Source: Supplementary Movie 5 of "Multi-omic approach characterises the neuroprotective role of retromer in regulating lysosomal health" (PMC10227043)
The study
The authors knock out VPS35, a core part of the Retromer sorting complex, in H4 human neuroglioma cells and compare lysosomes in knockout, wild-type and rescued cells using proteomics, RNA sequencing and microscopy.

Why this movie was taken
It is a wild-type reference for matching movies of VPS35 knockout cells. The living cell was co-transfected with LAMP1-GFP (green, marks late endosomal and lysosomal membranes) and mCherry-LC3 (marks autophagic compartments). Only the GFP channel is shown here; companion movies show mCherry and the merge. It is a single-panel close-up of a compartment the authors call an autolysosome, filmed by spinning disk microscopy at 37 °C. Live imaging was done in amino acid-free starvation medium or in full medium; which one applies here is not stated. The printed clock runs from 0:00:00 to 0:05:01, read as about 5 min. Scale bar 1 µm.

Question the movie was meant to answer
How do the shape and size of a LAMP1-positive compartment behave over a few minutes in a wild-type cell?

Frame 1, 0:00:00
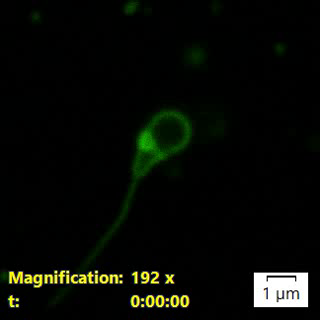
The organelle filmed here is a late endosome or lysosome, which the authors call an autolysosome: the product of an autophagosome fusing with lysosomes so that acid hydrolases can digest its cargo. LAMP1-GFP sits in its limiting membrane, so the label traces the membrane rather than the contents, and LC3 is not shown in this channel. Such organelles gain membrane by fusion and lose it through tubules and fission, which recycle proteins and, during autophagic lysosome reformation, regenerate small lysosomes. In other work, clathrin and PI(4,5)P2 help start these reformation tubules, and kinesin draws them along microtubules. Retromer sorts cargo from endosomes, and this wild-type cell sets the normal behaviour against which VPS35 loss is compared.

At the start the organelle is already strongly polarised. LAMP1 outlines a round, dark-centred vacuole about 1.4 µm across, whose membrane appears to continue into a tapering cone and a thin tubule at least 5 µm long. That length and gentle curve suggest pulling along a microtubule, though no motor or track is labelled. A LAMP1-rich body at the junction may be a small lysosome docked there or folded membrane; one frame cannot separate these, nor show whether the tubule is extending or retracting.

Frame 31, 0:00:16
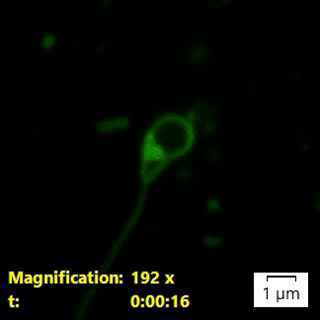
The autolysosome keeps its tubule for these 16 seconds without visible scission, so the membrane extension is stable on this timescale while remaining flexible. The tubule bends and straightens more than once and then curves again near its neck, as expected if changing tension or a shifting microtubule moves a tethered tube. Its far end swings out of this close-up, but the wider companion view of the same cell keeps it in sight: it grows by less than half a micrometre, so most of this change is sideways movement.

The vacuole holds its size, giving no sign of large net membrane gain or loss. The LAMP1-rich body, however, changes from a rounded lump into a wedge moulded between the vacuole and the hollow-looking cone. That suits a soft, membrane-rich compartment squeezed at the junction, though folded membrane or rotation remains possible. On the vacuole's opposite side, a free rod-shaped lysosome comes up to the rim at 3–4 s, and a thin LAMP1-positive projection stands out there from about 8 to 11 s before shrinking to a faint nub. The rod making brief contact is the likelier explanation, though a short tubule pulled from the vacuole would look similar.

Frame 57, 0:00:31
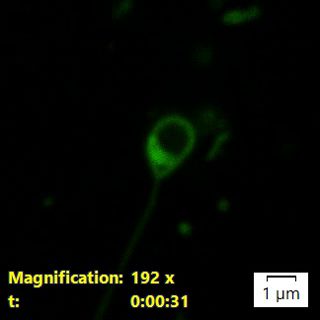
The autolysosome is drawing out its main tubule and may also have shed a small piece of membrane. In the wider companion view of the same cell, the tubule lengthens from about 6 to 9 µm during these 15 seconds, a steady 0.2 µm/s that fits pulling by motors. Meanwhile the cone behind it shortens and the LAMP1-rich wedge spreads into a crescent against the vacuole. The cone's membrane is probably being fed into the growing tubule, although rotation could contribute.

A thin LAMP1-positive projection stands out from the vacuole's side at 20–24 s and swings down alongside it by 25–26 s. By 27 s it is a separate rod about 1 µm long, which then moves farther away. This sequence fits tubule scission, one way lysosomes export membrane, but a tubular lysosome making brief contact would look similar. Another rod reached the opposite side of the vacuole at 17–19 s and faded just before this projection appeared, so it may have passed over or under the vacuole and emerged as this one. The scission machinery is unlabelled. The vacuole's diameter barely changes, as expected if any membrane loss from it was small.

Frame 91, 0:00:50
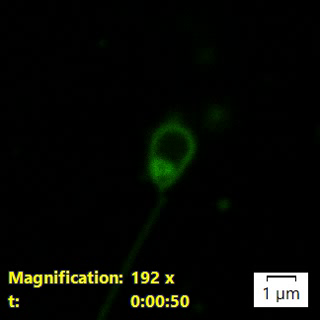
The autolysosome appears to be meeting a mobile tubular lysosome again, rather than simply exporting membrane. A similar LAMP1-positive rod moves off, bends at 37 s, returns beside the vacuole by 44 s and lies against the tubule neck at 47 s. By 50 s it is gone, leaving at most a slight swelling on the tubule. It may have fused, slid along the tubule or left the focal plane; no membrane transfer is resolved. If this is the same rod throughout, its return weakens my earlier scission reading and suggests two-way transport along microtubules.

The LAMP1-rich body contracts from a crescent into a compact lump by 37 s, then spreads across the cone's base by 50 s, so it remains deformable and held at the junction. From about 41 s the whole organelle shifts roughly 0.3 µm toward its still-attached tubule and the cone sharpens again, probably under renewed pulling. A blurred nub persists on the opposite pole from 44 s, while the vacuole's size changes little.

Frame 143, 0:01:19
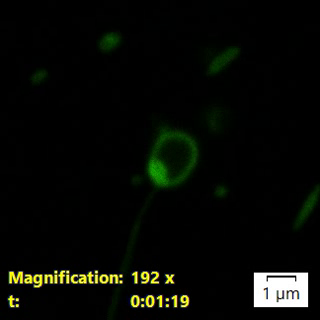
The pull on the autolysosome's tubule end is probably easing, so the cone relaxes into the body of the organelle. It shortens from about 60 s and is largely absorbed by 74 s, leaving a rounder base. The tubule, fairly straight until then, bows by 79 s, which suggests slack. Its neck is now faint, but scission is not shown.

A small LAMP1-positive carrier also comes in along the tubule. It appears beside the shaft at 57 s, moves toward the vacuole at roughly 0.8 µm/s and reaches the neck by 60 s, where a swelling stays until about 71 s and is then lost. Inward motor transport on a microtubule shared with the tubule, followed by docking, fits best; fusion cannot be seen with a membrane label.

As the cone disappears, the LAMP1-rich body moves from across its base to one side wall, becoming a compact lens, and the dark lumen extends into the space it vacated. This favours a discrete, deformable compartment pressed against or inside the vacuole over a simple fold at the neck, though rotation could mimic the shift. The larger lumen in this plane therefore need not mean swelling.

The opposite nub comes and goes, fitting short-lived tubules or contacts. More tubular lysosomes pass nearby, but none visibly fuses.

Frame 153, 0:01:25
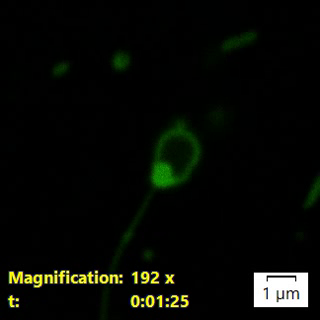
A small LAMP1-positive carrier appears to join the autolysosome's tubule, which remains connected at the neck. A faint dot beside the neck at 79 s overlaps the tubule by 80 s, and a swelling sits about 2 µm along it by 82 s, then stays nearly still. That travel, roughly 0.7 µm/s, fits motor transport along a shared microtubule. Docking, fusion and a membrane bulge within the tubule remain possible.

The tubule straightens between organelle and swelling and bends beyond it, so the slack was temporary; the swelling may mark a tether. Another small LAMP1 carrier moves quickly toward the tubule at 81–83 s, then slows without visible contact.

The LAMP1-rich body rounds up from a lens and bulges into the lumen, again behaving as a soft compartment. The opposite nub shifts from the vacuole's shoulder to its pole, briefly becoming a knob at 82 s. Because the body does not turn with it, simple rotation is unlikely; the nub's base, or a contacting vesicle, probably slides along the membrane.

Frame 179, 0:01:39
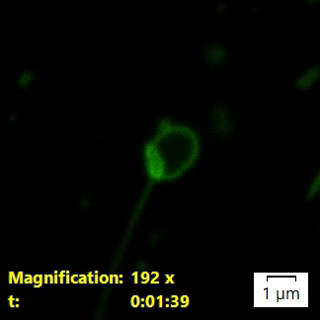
The autolysosome's tubule gives up some of its length while the organelle is remodelled behind it. In the wider companion view of the same cell, the tubule's far end draws back about 3 µm between 86 and 90 s and the shaft kinks sharply at 88 s before straightening. The swelling on it is lost at about 87 s, so the tether I suspected there, or one farther out, may have given way. The tubule stays attached throughout.

The LAMP1-rich body is a rounded lump until about 90 s, then lengthens up the side wall, and by 99 s it is a flattened lens that bulges outside the vacuole's contour. This favours a compartment pressed against the outside, or a membrane pocket there, over one inside the lumen. The opposite nub meanwhile moves about half a micrometre toward it. Their opposite directions around the rim argue against simple in-plane rotation. The vacuole is drawn into a teardrop at 90–94 s and is rounder by 99 s, with little change in size.

A small carrier appears at the neck at 93 s, runs outward beside the tubule at about 1.4 µm/s until 94 s, pauses against it and moves on by 98 s. That is motor transport along the tubule's track, with the source at the neck unresolved. A rod-shaped lysosome passes at about 1 µm/s, then slows without fusing.

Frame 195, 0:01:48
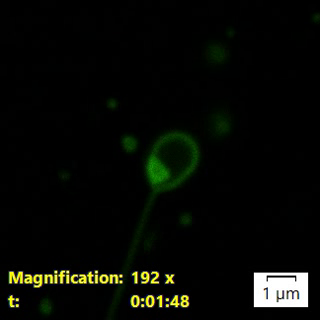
The autolysosome loses the nub it carried, which moves off intact and was probably a small lysosome docked on its rim. The nub becomes a rounder knob by 104 s, slides along the rim to the shoulder above the LAMP1-rich body at 105 s, and by 106 s is a separate LAMP1-positive vesicle about 0.5 µm wide, leaving the membrane smooth. Its wandering along the rim, with no bridge resolved as it leaves, favours undocking over fission of a bud, but neither is proven.

The LAMP1-rich body swells outward into a block at 101–102 s, away from the neck, then slides back and becomes a wedge within the vacuole's outline. This weakens my preference for an outside position; a soft subcompartment or membrane pocket within the shared outline now fits better. Meanwhile the cone re-forms and the organelle shifts about 0.3 µm toward its attached tubule, suggesting renewed pull.

A small carrier approaches the vacuole, pauses at 104–106 s and retraces its path at roughly 0.8 µm/s, as expected of two-way motor transport on one microtubule.

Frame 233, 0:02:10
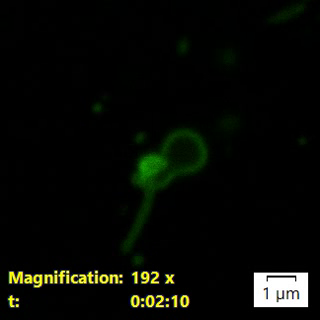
The autolysosome now reorganises abruptly, pinching at the waist while its tubule recoils. From 122 s a LAMP1-rich band separates the round vacuole from a small, dimmer chamber at the tubule's base. By 130 s the two form a dumbbell, still touching. This could be early fission or two compartments, previously pressed into one outline, moving apart; closure of the neck between them is unresolved. The LAMP1-rich body also bulges well outside the vacuole, so my preference for a pocket within its outline was probably too narrow.

The tubule is still about 8 µm long at 127 s in the wider companion view of this cell. It bows at 128 s, then its tip shoots back at about 3 µm/s, faster than any carrier here, and from 130 s it is a thicker tubule ending about 2.3 µm from the neck. Release of a distal tether would let tense membrane recoil, shorten and widen like this. No fragment stays behind, which argues against distal scission.

The vesicle that left the rim earlier slides down past the LAMP1-rich body at 109–111 s and settles at the neck by 112 s. It then lies against the body and stays distinct at 130 s, suggesting redocking without visible full fusion.

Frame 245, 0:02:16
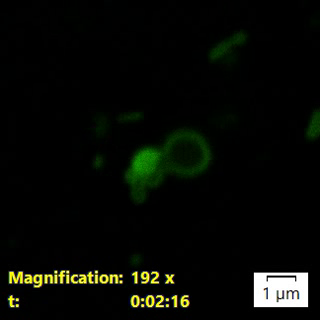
The tubule is retracting into the organelle, while the round vacuole separates from the compartments at its base. The tubule holds at about 2.3 µm until nearly 133 s, then shortens to roughly 0.6 µm by 135–136 s and becomes a thick stub. Its rounded tip again draws back without leaving a fragment, as in a recoil after loss of a tether. The two-second pause suggests a remaining attachment held it before letting go; minus-end-directed transport could also contribute.

The vacuole's wall runs on into the dimmer chamber until about 133 s, but by 135–136 s the vacuole has a nearly complete round rim. The chamber and stub stay with the LAMP1-rich body, which rounds up as though relieved of tension. This looks like late fission, or the separation of closely docked compartments. A faint bridge of signal remains, so contact or a thin neck cannot be excluded. The vesicle docked on the body stays distinct.

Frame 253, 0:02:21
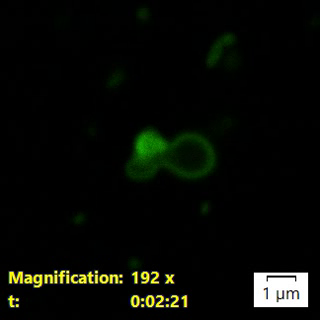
The retracted tubule is being absorbed into the chamber at the autolysosome's base, and the vacuole now looks reconnected to that chamber, or never fully separated from it. The thick stub shortens and merges into the chamber by about 140 s, leaving a smooth, hollow lobe roughly 1.1 µm wide. Loss of pulling tension would let the membrane relax into this rounder form.

From about 140 s the vacuole is no longer a closed ring: its wall flares toward the chamber as a teardrop, and the dim signal between them broadens into a neck. This weakens my late-fission reading. A persistent narrow neck coming back into view fits best, though refusion or tight docking is possible.

The LAMP1-rich body shifts about 0.6 µm away from the chamber's outer end and one corner is drawn into the vacuole junction, so it stays attached and deformable. The docked vesicle is no longer distinct; fusion or concealment could explain that. The vacuole's size barely changes.

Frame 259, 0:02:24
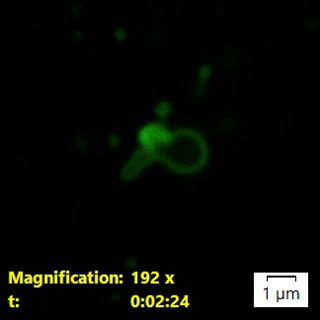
The autolysosome is pulling out a tubule again within seconds of absorbing the last one. The chamber at its base, still a rounded lobe at 142 s, narrows from about 143 s into a blunt tubule roughly 1.4 µm long and 0.5 µm wide. Its tip advances at around 0.5 µm/s, then pauses. The tubule points much as the lost one did, so motors have probably re-engaged the same or a neighbouring microtubule. The vacuole keeps its size and its wall flares into the tubule's base, further supporting a connection between the two.

The LAMP1-rich body is also drawn out, but on its opposite side. A peak at 142 s becomes a round, roughly 0.5 µm knob, which moves away until only a faint stalk joins it to the body by 144 s. This looks like budding with scission incomplete or unresolved; the earlier docked vesicle undocking, or pulling membrane with it, is the main alternative. Meanwhile the body flattens across the junction. A tubular lysosome moves closer without touching.

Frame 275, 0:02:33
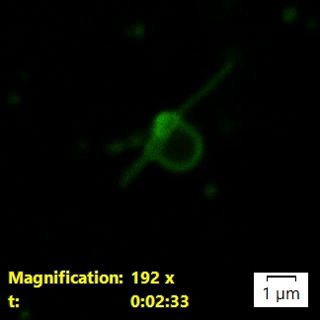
The autolysosome now extends a second tubule roughly opposite the first and releases a membrane carrier from its tip. The knob leaving the LAMP1-rich body stays joined by a thin tubule that lengthens to about 2 µm by 149 s. This supports pulled-out membrane over my alternative of simple undocking. At 150 s the knob is separate, leaving a bare tubule tip, and then travels away at roughly 1 µm/s. Scission, probably under motor pull, fits best; a docked vesicle that towed the tubule and then let go would look similar. The tubule survives, shortens slightly, then grows to about 2.7 µm by 153 s, so pulling has resumed.

The first tubule keeps its length but thins over a sharper cone, while the body slides toward the new tubule. Opposing pulls probably stretch the organelle, whose vacuole barely changes size. Meanwhile, a rod-shaped lysosome touches the body around 151 s and elongates beside the cone by 153 s; contact is plausible, fusion unproven.

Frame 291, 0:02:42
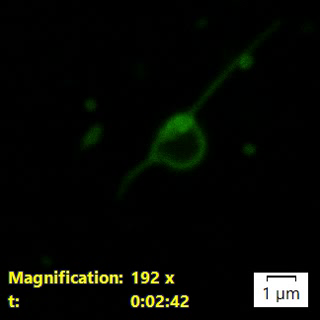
The autolysosome is drawn out between two opposing tubules, as expected if motors pull both along microtubules. The newer tubule grows from about 2.7 to 4.4 µm, averaging near 0.2 µm/s, while the older one thins, bends and lengthens slightly. In the wider companion view, the newer tubule points toward the perinuclear lysosome cluster and the older one toward the cell's edge, so dynein and kinesin respectively are likely pullers if microtubules radiate from the centre. Between them, the LAMP1-rich body slides about 0.5 µm to the newer tubule's base, flattening from a lump into a wedge.

A small LAMP1-positive vesicle comes in from beyond the growing tip, meets it around 158 s, then moves inward along the tubule at roughly 0.5 µm/s before stalling by 160–162 s. It moves against the tubule's growth, which suggests opposing motors on a shared track. The vesicle stays distinct and slightly off-axis, favouring docking over completed fusion.

The rod beside the cone is lost against the organelle by 155 s, and uneven patches with a small dim pocket appear along that wall at 155–156 s. At 158 s a rod emerges from the same side and is free by 160 s. Brief docking of one lysosome that lay across the wall, rather than fusion, fits best; release of new membrane is possible.

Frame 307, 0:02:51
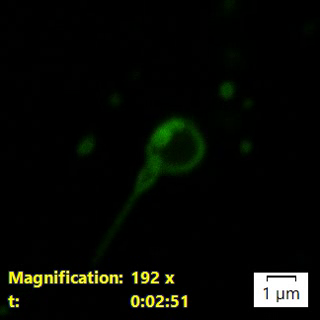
The autolysosome loses one side of its tug-of-war: the newer tubule collapses and the opposing one grows. The newer tubule bows at 165 s, shortens to about 2.6 µm by 167 s, then recoils to a stub within roughly a second and is absorbed by 171 s. Bowing followed by fast, fragment-free collapse fits motors losing their grip, although active retraction or unseen distal scission is possible. The vesicle on it shifts about 1 µm inward during the collapse, then stays behind as a separate spot, supporting docking over fusion.

Over the same seconds, the older tubule straightens and roughly doubles to about 4 µm, fastest as its rival collapses. This suggests that opposing tension had restrained it; membrane from the lost tubule may also feed it.

A hollow, spindle-shaped compartment about 1 µm long emerges at its base, probably the earlier dim chamber pulled out again. The LAMP1-rich body relaxes into a crescent along the vacuole, which becomes rounder but changes little in size.

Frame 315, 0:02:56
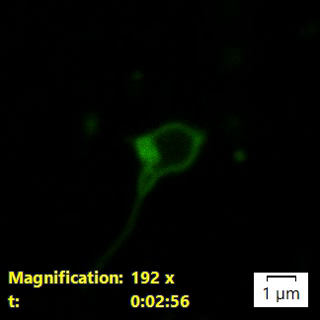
The autolysosome is now pulled at several points, and a small LAMP1-positive lysosome or vesicle probably docks on its rim. That vesicle moves toward the vacuole at 173–174 s. By 175 s it is no longer separate, and the rim nearest its last position carries a LAMP1-rich pointed corner that persists at 176 s. Contact followed by tethering or early fusion fits best, with motors still pulling on the joined membrane. A newly pulled tubule, with the vesicle leaving focus, is the alternative. No content mixing can be seen with a membrane label.

The LAMP1-rich body contracts from a crescent into a compact block within about two seconds, shifting roughly 0.7 µm toward the tubule's base. From 175 s a faint spike points outward from its far corner, perhaps a new tubule starting there. Stretched between these corners, the vacuole loses its roundness with little obvious change in size.

The long tubule stays attached but bends from 175 s, and its hollow spindle narrows into a cone, suggesting that the direction of tension has shifted.

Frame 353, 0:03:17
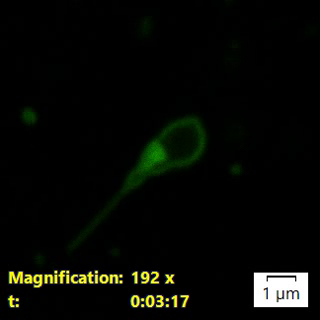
The autolysosome appears to release another small carrier opposite the vacuole, then settles under pull from a single tubule. The spike on the LAMP1-rich body was indeed a new tubule: it grows slowly to about 1.1 µm by 186 s and persists until 188.7 s. A small nub sits at its base from about 186.5 s. Between 188.7 and 189.3 s the tubule vanishes and a knob stands there on a short stalk. By 190.4 s the knob is separate, and it leaves at about 0.5 µm/s, a speed compatible with motor transport. The tubule may have collapsed into the knob before scission, or the nub may have been a docked lysosome that undocked as the tubule withdrew; the frames do not decide.

Losing this side pull probably explains what follows. The LAMP1-rich body rounds up and then tapers toward the long tubule, while the vacuole becomes a teardrop along the same axis with little change in size. The tubule swings into line, stays straight and holds roughly 3 µm, so tension persists.

The rim corner becomes a nub that slides along the vacuole by 183 s and is gone by 184 s, with no vesicle seen leaving. Fusion and undocking both remain possible, so my docking-or-fusion reading is unresolved.

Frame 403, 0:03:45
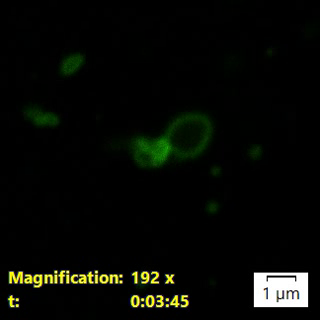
The autolysosome loses its hold on the tubule in stages while a second tubule appears beside it, and its compartments relax into a rounded cluster beside the vacuole. Measured from the LAMP1-rich body, the first tubule is about 4.3 µm long at 199 s and loses nearly half of that within about a second, thickening into a hollow cone. It re-extends to nearly 3 µm by 211 s, swings sideways and shortens by 220 s, and by 225 s has become a dim-centred lobe. Fast recoil, regrowth and collapse fit motors losing and regaining grip.

A faint haze beside the LAMP1-rich body from about 207 s grows into a faint projection by 225 s. The companion mCherry-LC3 channel shows it clearly as a second tubule, so it is probably only out of focus here. The first tubule swings toward it as it collapses, again suggesting competing pulls.

The small dim pocket beside the body at 201–206 s supports several compartments within one outline. The body then spreads across the junction by 220 s, and the vacuole rounds up behind a narrow waist. A similar waist widened again earlier, so this is not proof of fission.

The vacuole's far pole is briefly pulled into a spike at about 201 s, gone by 206 s, with no release resolved. Rod-shaped lysosomes gather nearby without touching.

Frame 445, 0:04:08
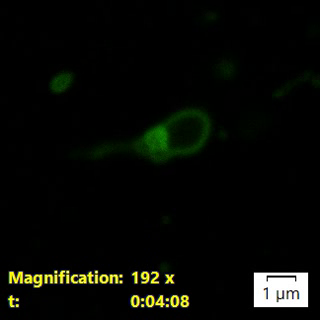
The autolysosome comes back under pull, now through its second tubule, and its basal compartments are drawn into line with the vacuole. The faint projection persists from 225 s, becomes clearer by 240 s and reaches about 2.5 µm by 244–248 s, with a swelling midway that could be cargo or a membrane bulge. Its LAMP1 signal is weak and broken at 230–240 s, but the companion mCherry-LC3 channel shows a tubule leaving the organelle throughout, with a dimmer distal part along the same line. Much of its apparent return is therefore probably the tubule coming into focus. It lies at an angle to the tubule that collapsed, so that earlier collapse still stands.

The dim-centred lobe is absorbed into a compact body by 229 s, and a cone re-forms from about 240 s. The narrow waist meanwhile widens until the vacuole's wall runs into the cone's base as a teardrop. This again argues against completed fission; the vacuole's size barely changes.

A two-lobed lysosome nearby comes apart by 229 s, through fission or separation of touching organelles. A rod-shaped lysosome passes the vacuole, then lengthens and thins as it recedes, without visible fusion.

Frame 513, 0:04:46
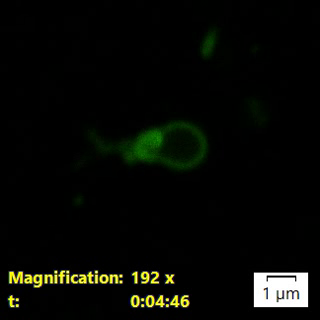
The autolysosome stays under tension while a small lysosome docks at its tubule neck, rides along the tubule and leaves again. The vesicle comes over the vacuole at 250–253 s and from 254 s is a LAMP1-rich swelling at the neck. After about 13 seconds there it slides outward along the tubule at 267–269 s and is a separate vesicle by 270 s. It stays distinct throughout, which favours docking and undocking over fusion. A vesicle, perhaps the same one, comes back beside the base at 276 s, retreats at 283 s and meets the base at 286 s, leaving a nub.

The tubule fades over 254–274 s. From 279 s its tip swings to a new angle and by 286 s it is kinked, with a weaker streak along the older direction. The companion mCherry-LC3 channel shows both limbs, meeting at the bend. A forked tubule, with motors on two microtubules, fits this pattern; a severed end or a separate lysosome touching the bend are alternatives.

By 274 s a small dim-centred chamber lies near the neck, and a second dim pocket opens within the LAMP1-rich body, which curls into a hook around it by 280 s. These lumens further support several soft, closely packed compartments over one solid body; by 286 s it is compact again. The vacuole relaxes from a teardrop to a rounder form, with little change in size.

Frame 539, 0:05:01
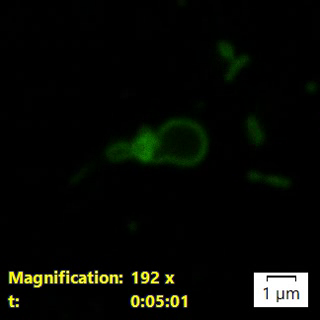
The autolysosome loses its pull once more, and its tubule relaxes into a hollow compartment. The angled tubule straightens by 291 s, then fades and shortens; by 296 s it is a cone, and by 299 s a rounded, dim-centred lobe nearly 1 µm long, much like the chamber formed after earlier collapses. The streak along the older direction stays in place, apparently detached, as this happens. This weakens my forked-tubule idea and favours a separate lysosome or a severed tubule remnant, although an out-of-focus link is possible.

A small nub appears beside the LAMP1-rich body at 294 s, shifts onto the vacuole's shoulder by 299 s and blends into the body's peak by 301 s. It could be a docked vesicle or a bud; fusion is unproven. Two nearby lysosomes meet at 301 s without resolved fusion.

The vacuole keeps its size. Over five minutes, this wild-type organelle was reshaped repeatedly by tubules and contacts, with no obvious large change in vacuole size.

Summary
The autolysosome is a LAMP1-bounded vacuole joined to a soft LAMP1-rich body and to membrane that can be drawn into tubules. Motors on microtubules probably do the pulling, and the membrane relaxes when their grip fails, though neither is labelled. In the wider companion view, the first tubule points toward the cell's edge and lengthens from about 5 to 9 µm in the first half minute, then loses about 3 µm at 1:26–1:30. It recoils at about 3 µm/s at 2:08 and becomes a hollow lobe by 2:21, while the vacuole seems to pinch off but then looks connected again. A new tubule forms by 2:24. A second, opposing tubule appears to release a carrier near 2:30, reaches about 4.4 µm by 2:42 and collapses by 2:51 as the first lengthens. Another carrier leaves at 3:10. The long tubule recoils at 3:19 and collapses by 3:45, while another, mostly out of focus, appears beside it from about 3:27, comes into clearer view by 4:08 and relaxes into a lobe at 4:59. Small lysosomes dock and leave repeatedly, some within seconds and one after about 15 s (1:45–1:52, 2:31–2:40, 4:14–4:30); no fusion is proven.

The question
The movie answers partly: this compartment's shape changes continually, while its vacuole stays nearly the same size. The organelle goes from a vacuole with a long tubule (0:00, 1:25) to a compact cluster (2:21), to an angular vacuole pulled at several points (2:56), and ends with a hollow lobe (5:01). The vacuole measures roughly 1.3–1.6 µm across its membrane, fluctuating in both directions; it is among the largest at the end, but tilt, focus and changing shape could explain that. One optical plane gives neither volume nor total membrane area. The LAMP1 channel alone cannot confirm identity, but in the companion channel mCherry-LC3 fills the vacuole, the basal compartments and much of the tubules, as expected of an autolysosome. A companion VPS35 knockout close-up shows a vacuole crowded by other LAMP1-positive compartments, with no comparably long tubule in the frames sampled. One organelle of each kind cannot define the wild-type range or the effect of VPS35 loss.

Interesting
First, opposing tubules seem mechanically coupled. The older one roughly doubles in length as its rival collapses (2:42–2:51), suggesting shared tension or membrane supply. The rival points toward the perinuclear lysosome cluster, so kinesin and dynein may be pulling against each other. On damaged lysosomes, opposing motor adaptors extend and retract tubules in this way (PMC12459091). I am moderately confident of the coupling, less so of the motors. Labelling microtubules and severing one tubule by laser would test this.

Second, the LAMP1-rich body deforms and slides for five minutes but never blends into the vacuole wall, and small lumens open beside or within it (3:21–3:26, 4:34). It contains LC3 at levels similar to the vacuole, so it is probably part of the autolysosome: a cluster of docked autolysosomes or a folded membrane reservoir. I am confident that it persists, but not of its nature. Photobleaching LAMP1, a lumenal dextran and correlative electron microscopy would show whether membrane and contents are continuous.

Third, main tubules often retract into a hollow lobe and are followed by new ones, while apparent scission is rare. In autophagic lysosome reformation, scission of tubules drawn out by kinesin yields new lysosomes (PMC6697732), so many tubules here may be reversible attempts. The fast recoil at 2:08 left no fragment and outran every carrier, pointing to stored membrane tension rather than motor retraction. I am moderately confident, because focus can hide tubules. Volumetric imaging with labelled microtubules, plus acute kinesin or dynamin inhibition, would separate retraction from scission.

